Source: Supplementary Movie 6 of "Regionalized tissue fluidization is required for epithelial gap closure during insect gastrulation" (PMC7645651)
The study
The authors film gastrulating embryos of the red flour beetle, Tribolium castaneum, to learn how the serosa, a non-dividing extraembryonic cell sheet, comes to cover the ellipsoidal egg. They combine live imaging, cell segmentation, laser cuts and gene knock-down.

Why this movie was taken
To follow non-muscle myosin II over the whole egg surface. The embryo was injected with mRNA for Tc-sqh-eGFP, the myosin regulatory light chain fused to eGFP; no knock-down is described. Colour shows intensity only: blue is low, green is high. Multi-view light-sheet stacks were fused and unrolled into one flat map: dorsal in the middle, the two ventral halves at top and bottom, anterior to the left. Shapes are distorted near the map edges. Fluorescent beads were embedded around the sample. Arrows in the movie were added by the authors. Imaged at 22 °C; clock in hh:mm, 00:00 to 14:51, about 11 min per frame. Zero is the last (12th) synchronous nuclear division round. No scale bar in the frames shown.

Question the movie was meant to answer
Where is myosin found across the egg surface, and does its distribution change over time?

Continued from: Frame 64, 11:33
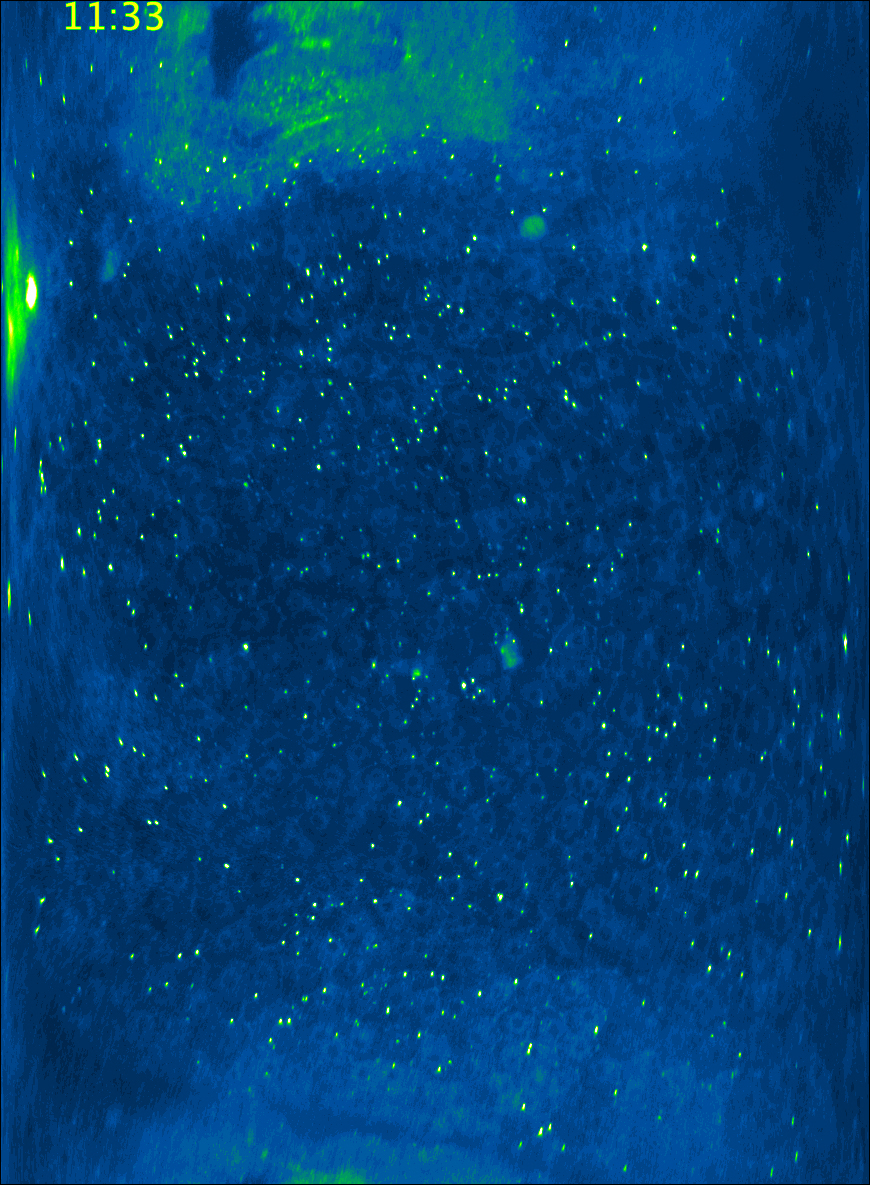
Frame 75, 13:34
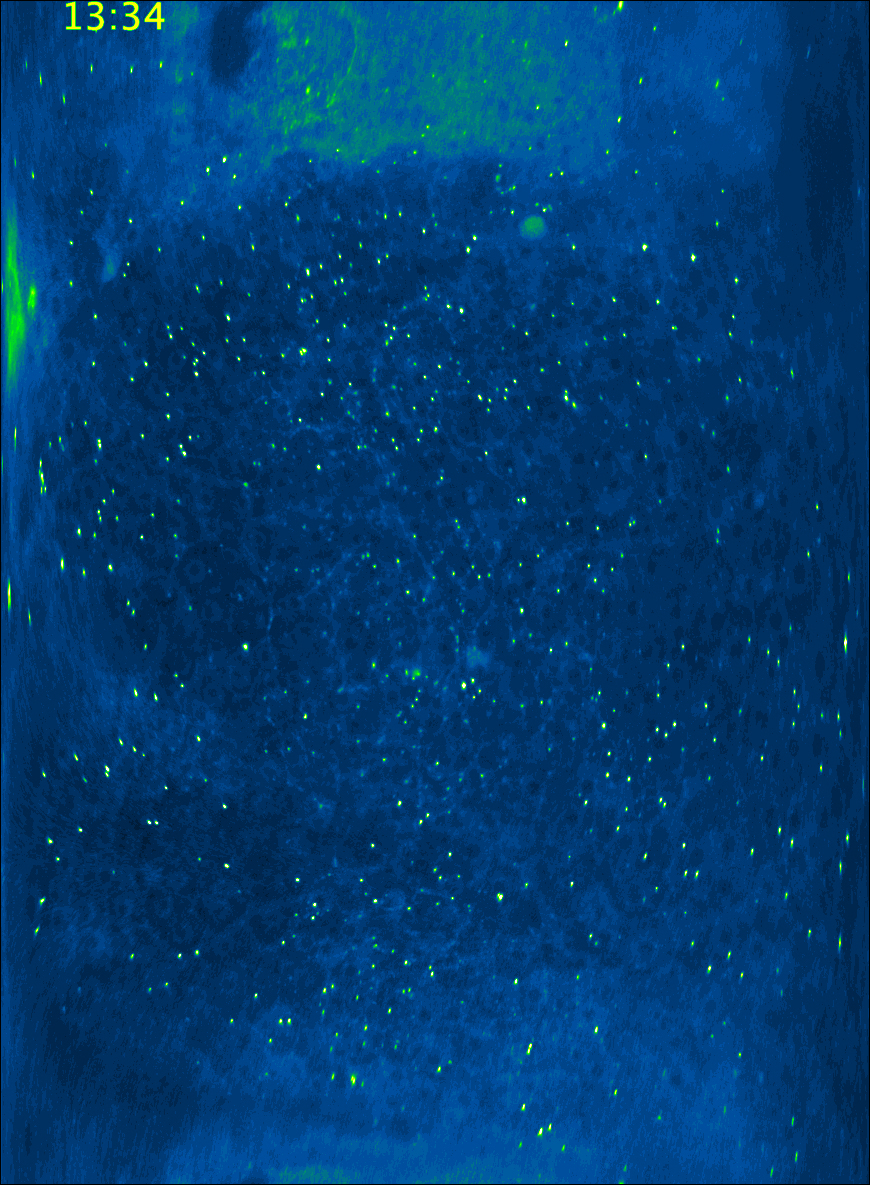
The serosal window is still closing, slowly, around the head region. A thin, curved myosin line, marked by the authors' arrow near 13:01–13:23, becomes a clear arc behind the head-lobe mesh and curves round its flank from about 12:06. It creeps toward the anterior pole at a nearly steady 3% of the mapped egg length per hour through 13:34. It is the posterior rim of the window, shrinking as a late ring, as expected of a contracting purse-string, although its tension is not measured here. The oblique strands beside it break into puncta by about 12:50, as expected if edge cells relax or move below the mapped surface. One dark anterior pocket persists inside the ring, so closure is not complete.

Dorsally, serosal rings fade. Fine myosin threads and dots stand out only at 13:34, within one 11-min step. The bright hole remnant dims from about 12:17, slips slightly anteriorly, and is hard to follow by that frame, so a change in the mapped depth, bringing deeper or more superficial myosin into view, is more likely than new filaments.

At the anterior pole, the compact body loses its bright core gradually from about 12:00, perhaps by dispersal or sinking.

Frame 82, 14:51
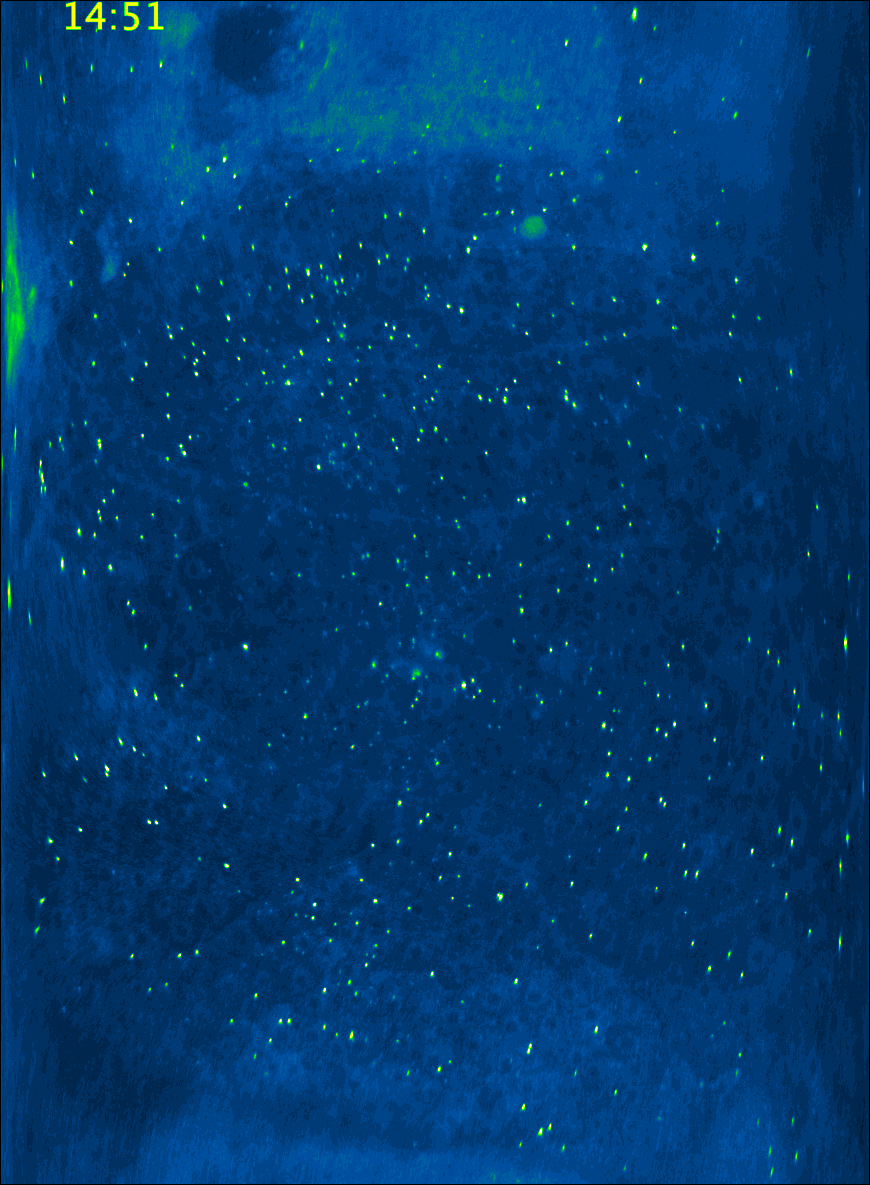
The serosal window is still narrowing, and it has not sealed. The curved myosin rim behind the head-lobe mesh weakens, especially after 14:18, but can still be followed at 14:51, when it has crept forward by a further 3% or so of the mapped egg length, slightly more slowly than before. The ring now encloses only a small patch of head-lobe mesh and the dark anterior pocket. The mesh blurs and dims, mostly after 14:18, so the embryo's head is probably sinking away from the surface as the edge passes over it. The pocket looks wider and rounder, as if more of the space beneath the window is exposed while the head withdraws. A thinning but persistent rim fits a purse-string still at work with less myosin, or a rim moving slightly out of the mapped layer.

Dorsally, the fine threads weaken by 13:56, partly return around 14:18–14:29, then fade again; a diffuse patch beside the anterior pocket tends to brighten when they are weak. Small movements of the yolk or embryo, or changes in mapped depth, probably bring this myosin in and out of view. The dorsal serosa otherwise keeps faint rings around dark nuclei without dividing.

Overall, myosin goes from a near-uniform mesh to strong enrichment in embryonic tissue and its boundary cable, with little in the spread serosa, and a faint closing ring remains at the end.

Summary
The Tribolium blastoderm divides into a spreading serosa and a condensing embryo, with myosin redistributing as they separate. At 00:00 myosin outlines a near-uniform honeycomb, broken by a few probable holes three to four cells wide. Foci multiply from about 00:33 to 02:01, probably as cells close basally, and fill the holes, which close to myosin-rich spots between about 02:56 and 04:02. Short bars from 02:34 to at least 03:40 suggest cytokinesis outside the anterior-dorsal serosa. From about 04:13 the posterior edge draws in. A myosin line, first seen on one anterior flank by 04:02, becomes a cable; its dorsal arc is clear near 04:57, sweeps posteriorly and leaves the dorsal surface around the pole by about 06:14. Serosal cells widen and lose myosin while embryonic tissue stays bright. By 07:31 myosin-lined folds frame a ventral window over the embryo, whose midline is strongly enriched, probably marking mesoderm infolding. Dorsal flow stops by about 07:53, but the window keeps narrowing at a few percent of the mapped egg length per hour. Posterior infolding probably pulls the sheet early, and a shortening cable could act as a purse-string later, but tension was not measured. A late myosin ring around the head lobes shrinks from about 12:06 and is still visible, fainter, at 14:51 with an open dark pocket inside it: the serosa has not sealed.

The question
The movie answers this clearly for broad distribution and partly for detail. Myosin lies across the whole surface at 00:00, mostly at cell borders. By 04:02 it is richer in ventral and lateral embryonic tissue than in the anterior-dorsal serosa. Between 04:57 and 05:52 the boundary line becomes an extended cable at the probable serosa–amnion edge. At 07:31 myosin is concentrated in the embryo, its midline and the fold rim, while the serosa is weak. By 11:33 enrichment is confined largely to the closing ventral region; it then fades, with a thin ring persisting to the end. Reporter dilution, uneven mRNA and mapped depth limit intensity comparisons; the split ventral map complicates closure, and myosin level does not measure force.

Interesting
1. A myosin line on one anterior flank by 04:02 sits between large serosa-like and small embryonic cells and sharpens into the cable there, before the dorsal arc is clear. Fate patterning may set the boundary before tissue flow. Confidence is moderate; image myosin with a serosal marker such as zerknüllt-1, then repeat after its knock-down.

2. The closing lateral rim gives way to parallel, oblique strands from about 08:15, still visible at 11:33, and a single thin ring then emerges. Tension may pass from one cable to several rows of stretched cells and back to a ring, or the strands may be folded amnion. I am confident of the pattern but not its cause; membrane labelling, depth-resolved sections and laser cuts along and across strands would distinguish these.

3. The early blastoderm closes holes with dense myosin foci, before any cable forms. Wild-type Tribolium blastoderms can have passing holes [PMC6794076], but injection damage cannot be excluded here. I am confident that they close, less so of how; compare uninjected transgenic embryos, and test whether lowering myosin activity leaves holes that tear once the serosa spreads.

